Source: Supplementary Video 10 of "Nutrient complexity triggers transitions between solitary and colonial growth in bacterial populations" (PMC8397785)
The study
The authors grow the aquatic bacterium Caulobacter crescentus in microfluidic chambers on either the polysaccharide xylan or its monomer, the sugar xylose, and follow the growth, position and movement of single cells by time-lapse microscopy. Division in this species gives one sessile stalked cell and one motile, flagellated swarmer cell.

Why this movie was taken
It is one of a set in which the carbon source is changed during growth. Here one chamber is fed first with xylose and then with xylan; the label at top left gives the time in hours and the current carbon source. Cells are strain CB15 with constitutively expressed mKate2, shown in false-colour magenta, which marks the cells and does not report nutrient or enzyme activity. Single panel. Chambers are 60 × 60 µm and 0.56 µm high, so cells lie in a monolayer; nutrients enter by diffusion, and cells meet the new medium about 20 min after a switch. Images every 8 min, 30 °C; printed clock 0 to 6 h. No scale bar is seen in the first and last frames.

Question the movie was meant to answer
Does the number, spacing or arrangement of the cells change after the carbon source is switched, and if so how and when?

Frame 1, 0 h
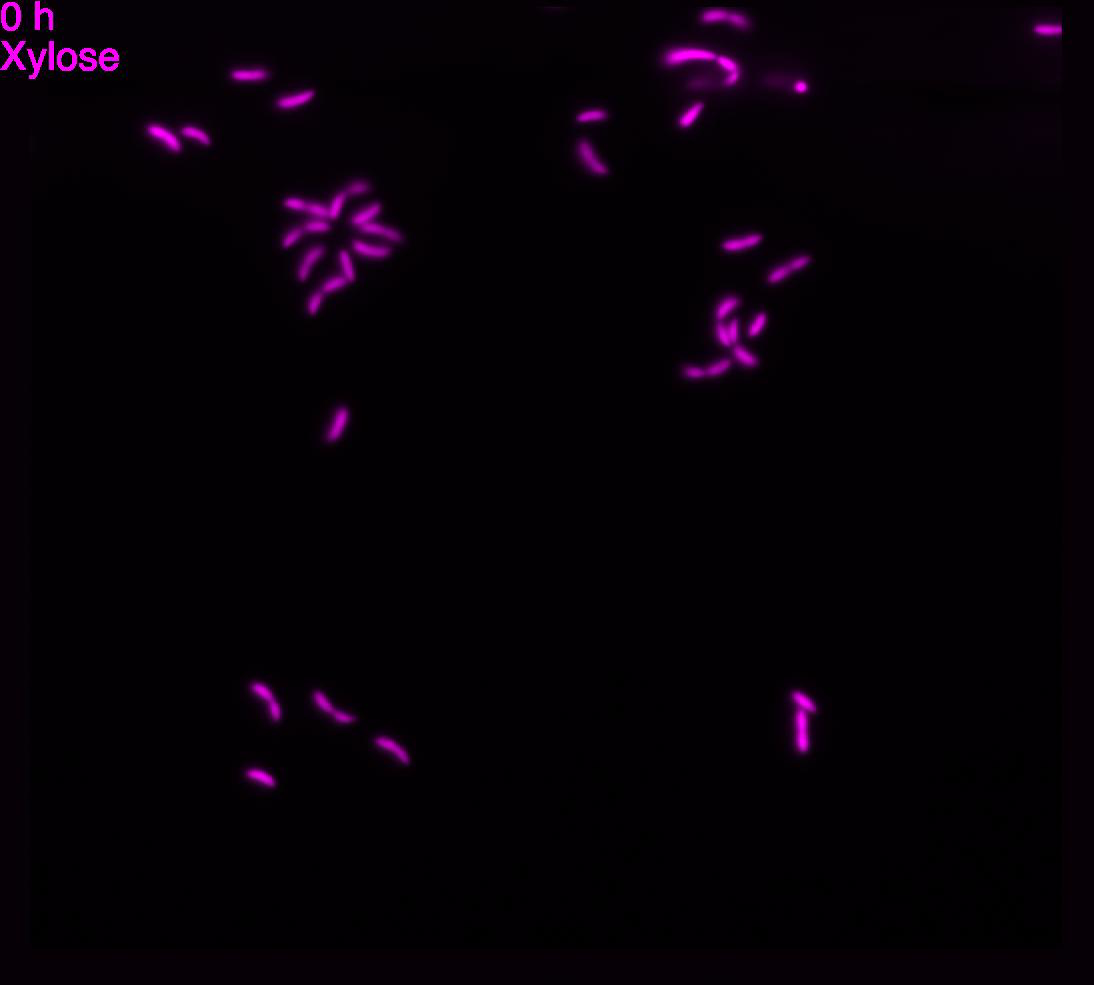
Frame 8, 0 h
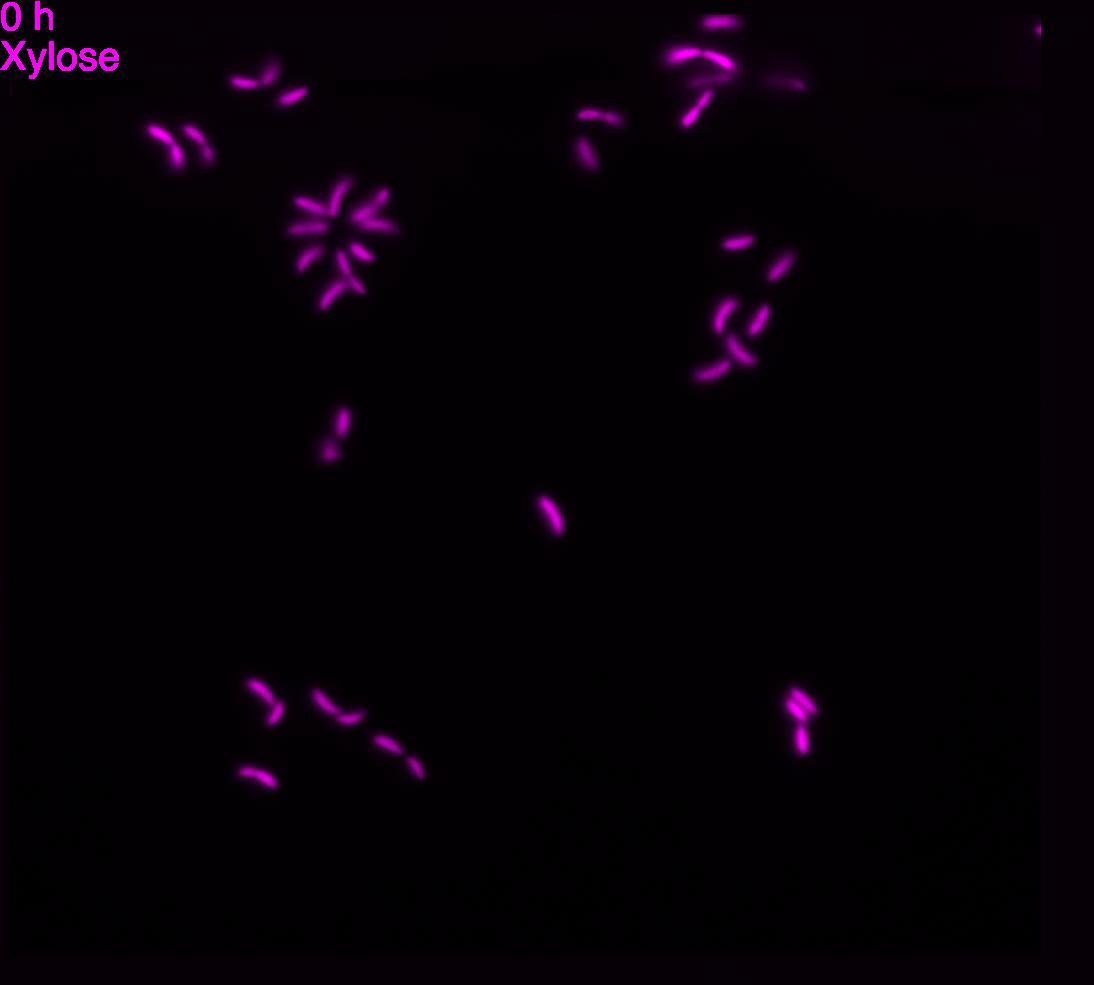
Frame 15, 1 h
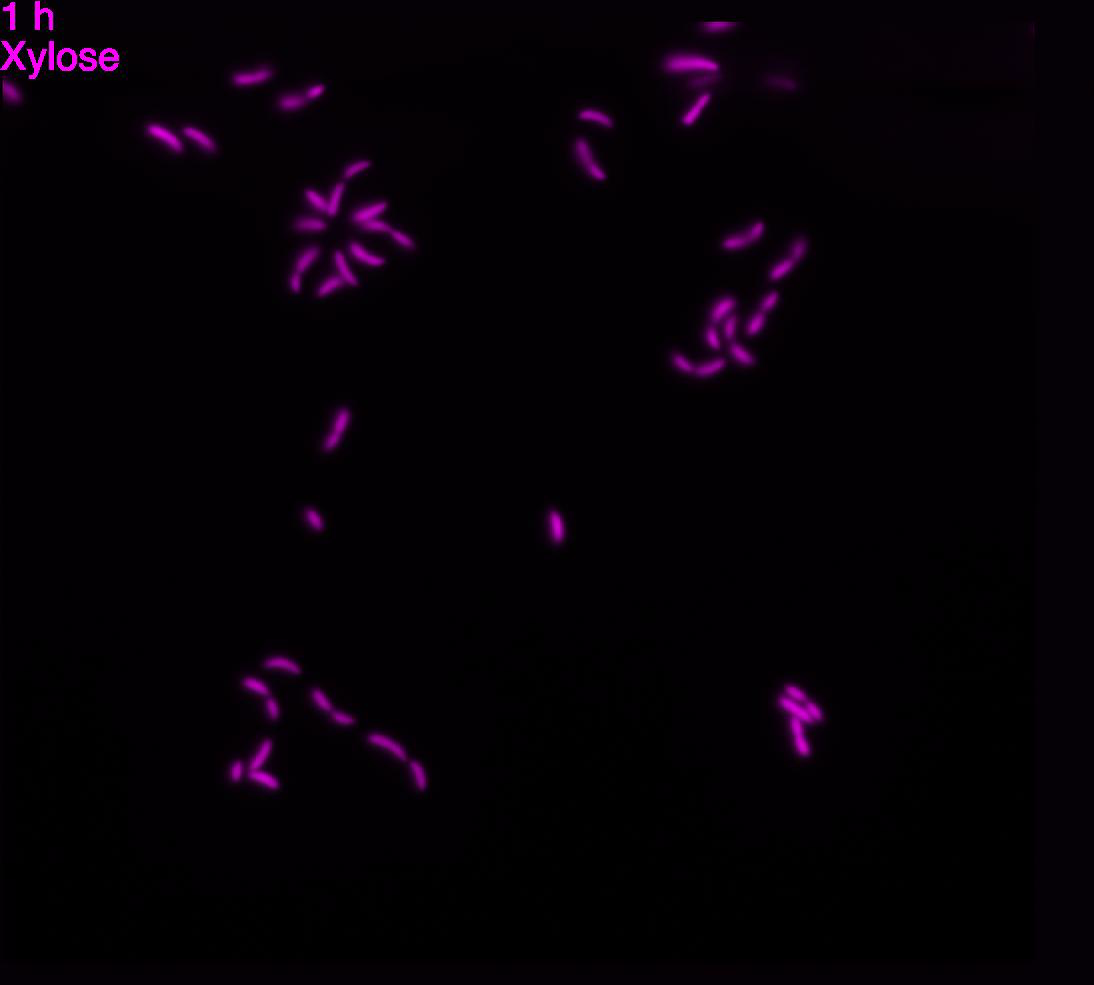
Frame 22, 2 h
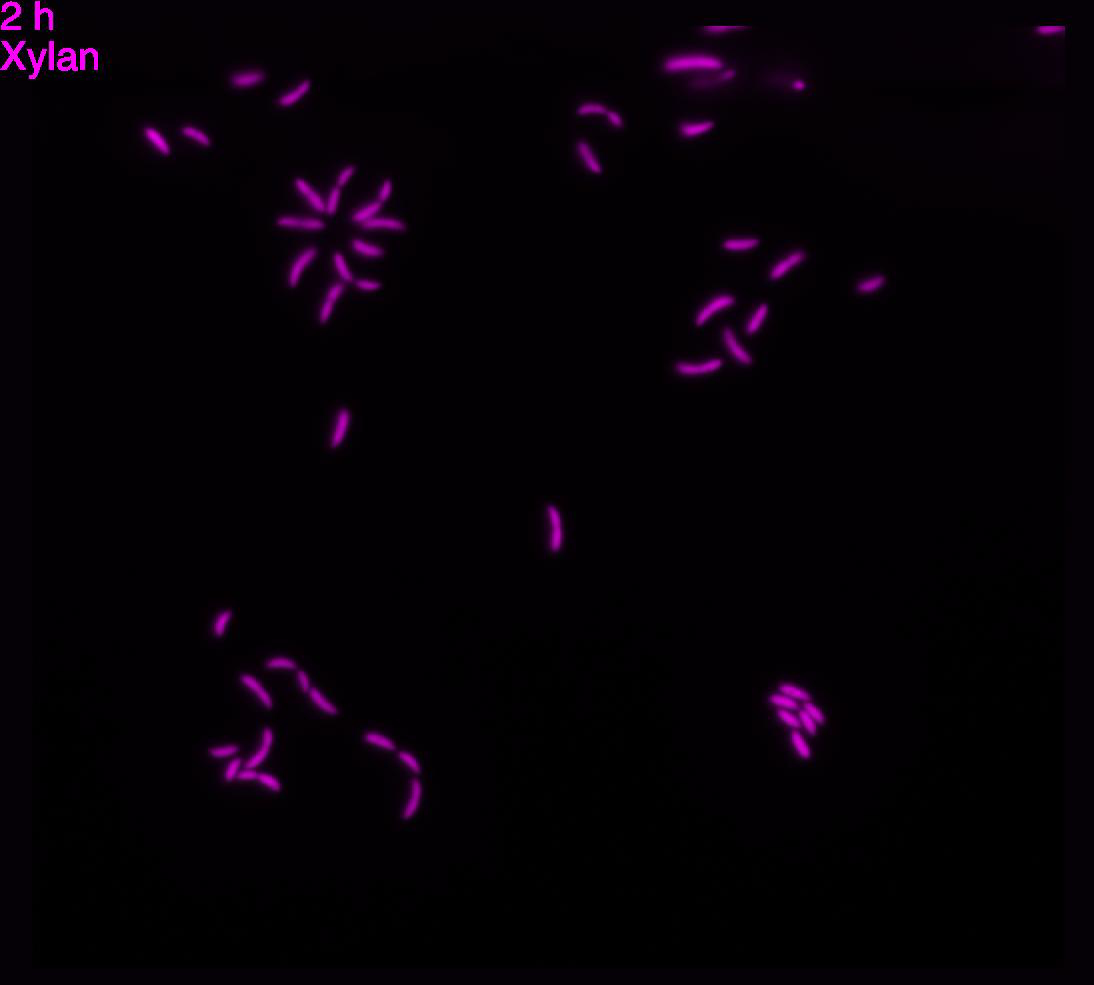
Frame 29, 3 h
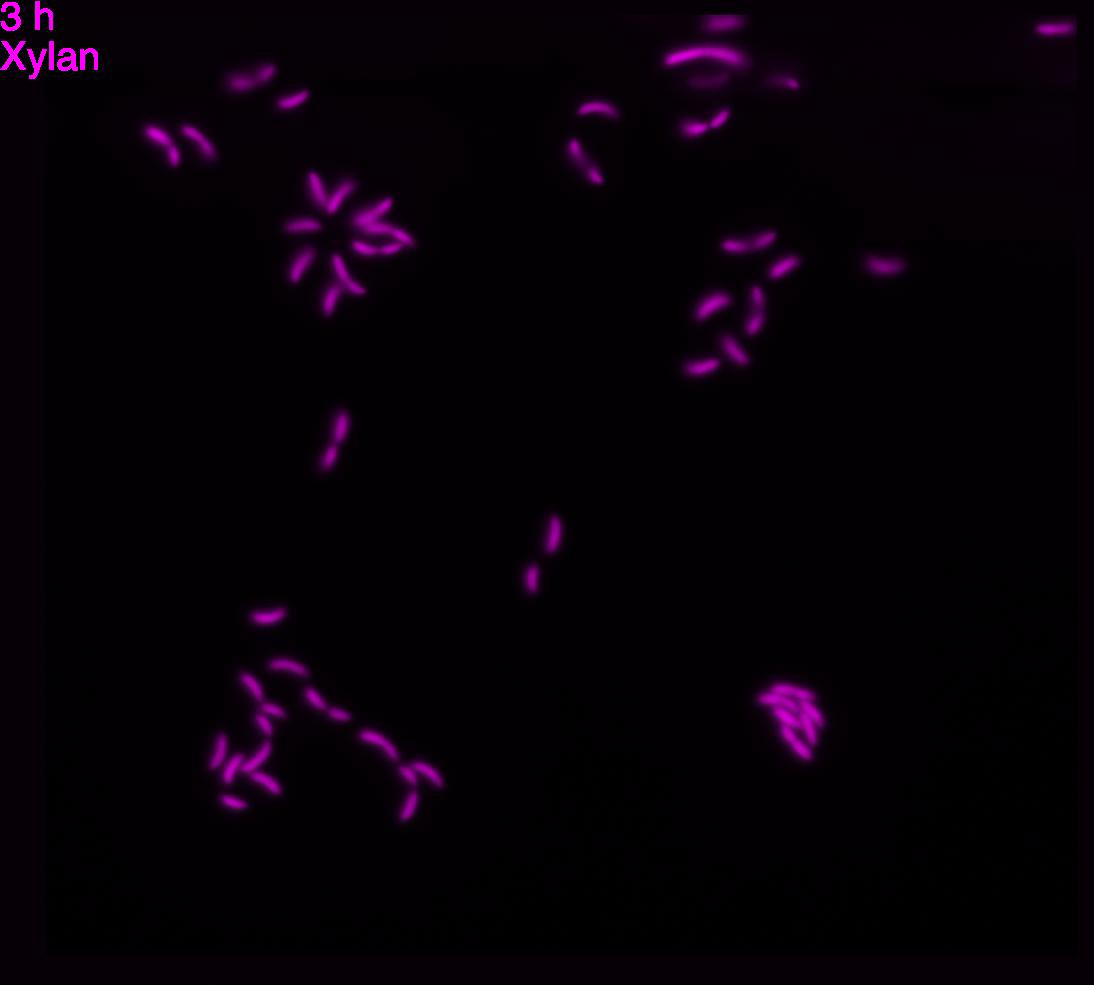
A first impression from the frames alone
Two founder groups retain daughters before xylan arrives. Seen: on xylose, daughters in the lower-left group move a short way and stop, and the lower-right knot shows no loss, while most cells elsewhere shed their daughters. Both groups keep expanding after the switch with no sharp onset. Inference: this looks like a local or lineage property (adhesion, holdfast timing, motility defect, surface or flow) that xylan may permit or strengthen but did not start here. It matters for reading the movie as a response to food.

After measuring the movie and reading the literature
Two groups kept daughters before the food switch
In one chamber, two small groups of Caulobacter kept 7 of 8 newborn cells while still fed simple sugar, when the other groups scored kept 0 of about 24, so much of the later clustering on the polymer grew from groups that were already building up before the switch; why they differ was not tested.

The tests that would settle the cause (lineage tracking, motility, many chambers) cannot be run on this material, and the effect repeats in 0 of 2 xylose movies. What stands is an observation in one chamber.

The movie asks how Caulobacter responds when xylose is replaced by xylan. On xylose, frames 1-17, the lower-left group kept four of five daughters and the compact lower-right knot three of three. One lower-left retention may be an immigrant. The other groups scored kept none of about 24. With two groups chosen after looking, p = 2e-6 is only descriptive.

Area agrees: the two groups reached 1.8-1.9 times their starting area by frame 19, before xylan should act, and grew at 0.40 and 0.35/h later. The rosette and upper right had shrunk by frame 19 and rose about 1.2-fold in the next 4.5 h; the rosette was visibly still releasing daughters to at least frame 36. Against a pure pre-switch reading, a bend near frames 17-24 fits clearly better than one slope, although a brightness-related dip inflates it. The centre cell also has a companion from frame 50. Xylan may therefore strengthen retention or growth.

Comparisons are mixed. Xylose Video 2 mostly sheds. In xylose Video 12 the right knot barely grows, but its left groups grow briefly before levelling off. Unevenness is not special to xylose: in xylan Video 1 an interior founder forms a colony while cells by the opening hardly increase. Here the retaining groups are deepest. Depth combined with attachment or crowding is my favoured cause, untested; depth alone fails because mid-depth cells here and deep cells in Video 2 export. A sticky or poorly motile clone remains possible, chiefly for the knot.

The paper says that only very small microcolonies form. Its Fig. 5f mean rises before time zero without a clear break, and Fig. 5d starts with a packed knot in another chamber. The rise is thus plotted but, in what I read, not discussed, and the group split is not described. One caution: Fig. 5f uses 4 h before the switch, this movie has 2.1 h labelled, so timing needs checking. Short post-birth walks are known under flow.

Conclusion: the observation stands for this chamber and makes the movie weak evidence for xylan-triggered aggregation. It does not challenge the constant-medium or xylan-to-xylose results.

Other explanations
1. Heritable or lineage trait such as poor motility or over-adhesion (about 20%, untested). For: LR 3 of 3 kept, no visible loss; flagellar mutants adhere more (abstract of PMC7885107). Against: LL released a cell at 16-19 and others later.

2. History before frame 1 (about 15%, untested). Against: neighbours shared the chamber.

3. Wrong or shifted switch label (about 10%). Fig. 5f is normalised ~4 h before the switch, but this movie has only ~2.1 h of labelled xylose; Video 12, also 54 frames, changes label between frames 34 and 38. A later true switch strengthens the finding; xylan before frame 1 would undo it. About six upper daughters vanish at frames 14-16 together with an area dip, which may be handling at the labelled time (inference).

4. Xylan alone (about 7%). For: the better-fitting bend near frames 17-24. Against: x1.8-1.9 before it.

5. Segmentation, focus or splice artefact (<3%). Direct cell views agree and no frames repeat.

6. Immigrants: possible for 1 of the 4 LL retentions; not seen for LR.

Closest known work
PMC8397785 (source, opened): same movie. Plots the mean pre-switch rise (Fig. 5f) but reads retention as a carbon-source response. Left as new: the split between groups within one chamber on xylose, and that the growing groups were the ones already keeping daughters.

PMC6581867 (opened, keyword passages): newborn swarmers under flow walk several micrometres in small steps that stop 20-30 min after separation. Same: short moves after birth. Differs: strong flow, hfsK mutant in the example read, no carbon switch, no comparison of groups.

PMC7885107 and PMC9851616 (abstracts only): flagellar perturbation raises adhesion; extracellular DNA keeps newborn cells out of biofilms. Both bear on rivals only.

The 2014 curved-shape paper cited in the supplement was not found by search and not checked.

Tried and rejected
Automatic cell counts failed in packed knots (LR read 1 to 15), so area and hand scoring were used. NA1000 Video 5 is not a good control: no holdfast, hard-thresholded display, no visible walls. Video 9 shows xylan colonies dispersing after xylose (compact at 1471, partly dispersed by 1489-1507), which supports the paper's stronger claim and does not test this one. Depth alone rejected by Videos 2 and 12. A hinge scan found a mild bend, not a sharp start, and that counts partly against the reader. Not done: single-cell elongation rates, lineage tracking, blinded rescoring, per-division scoring of all groups after the switch.

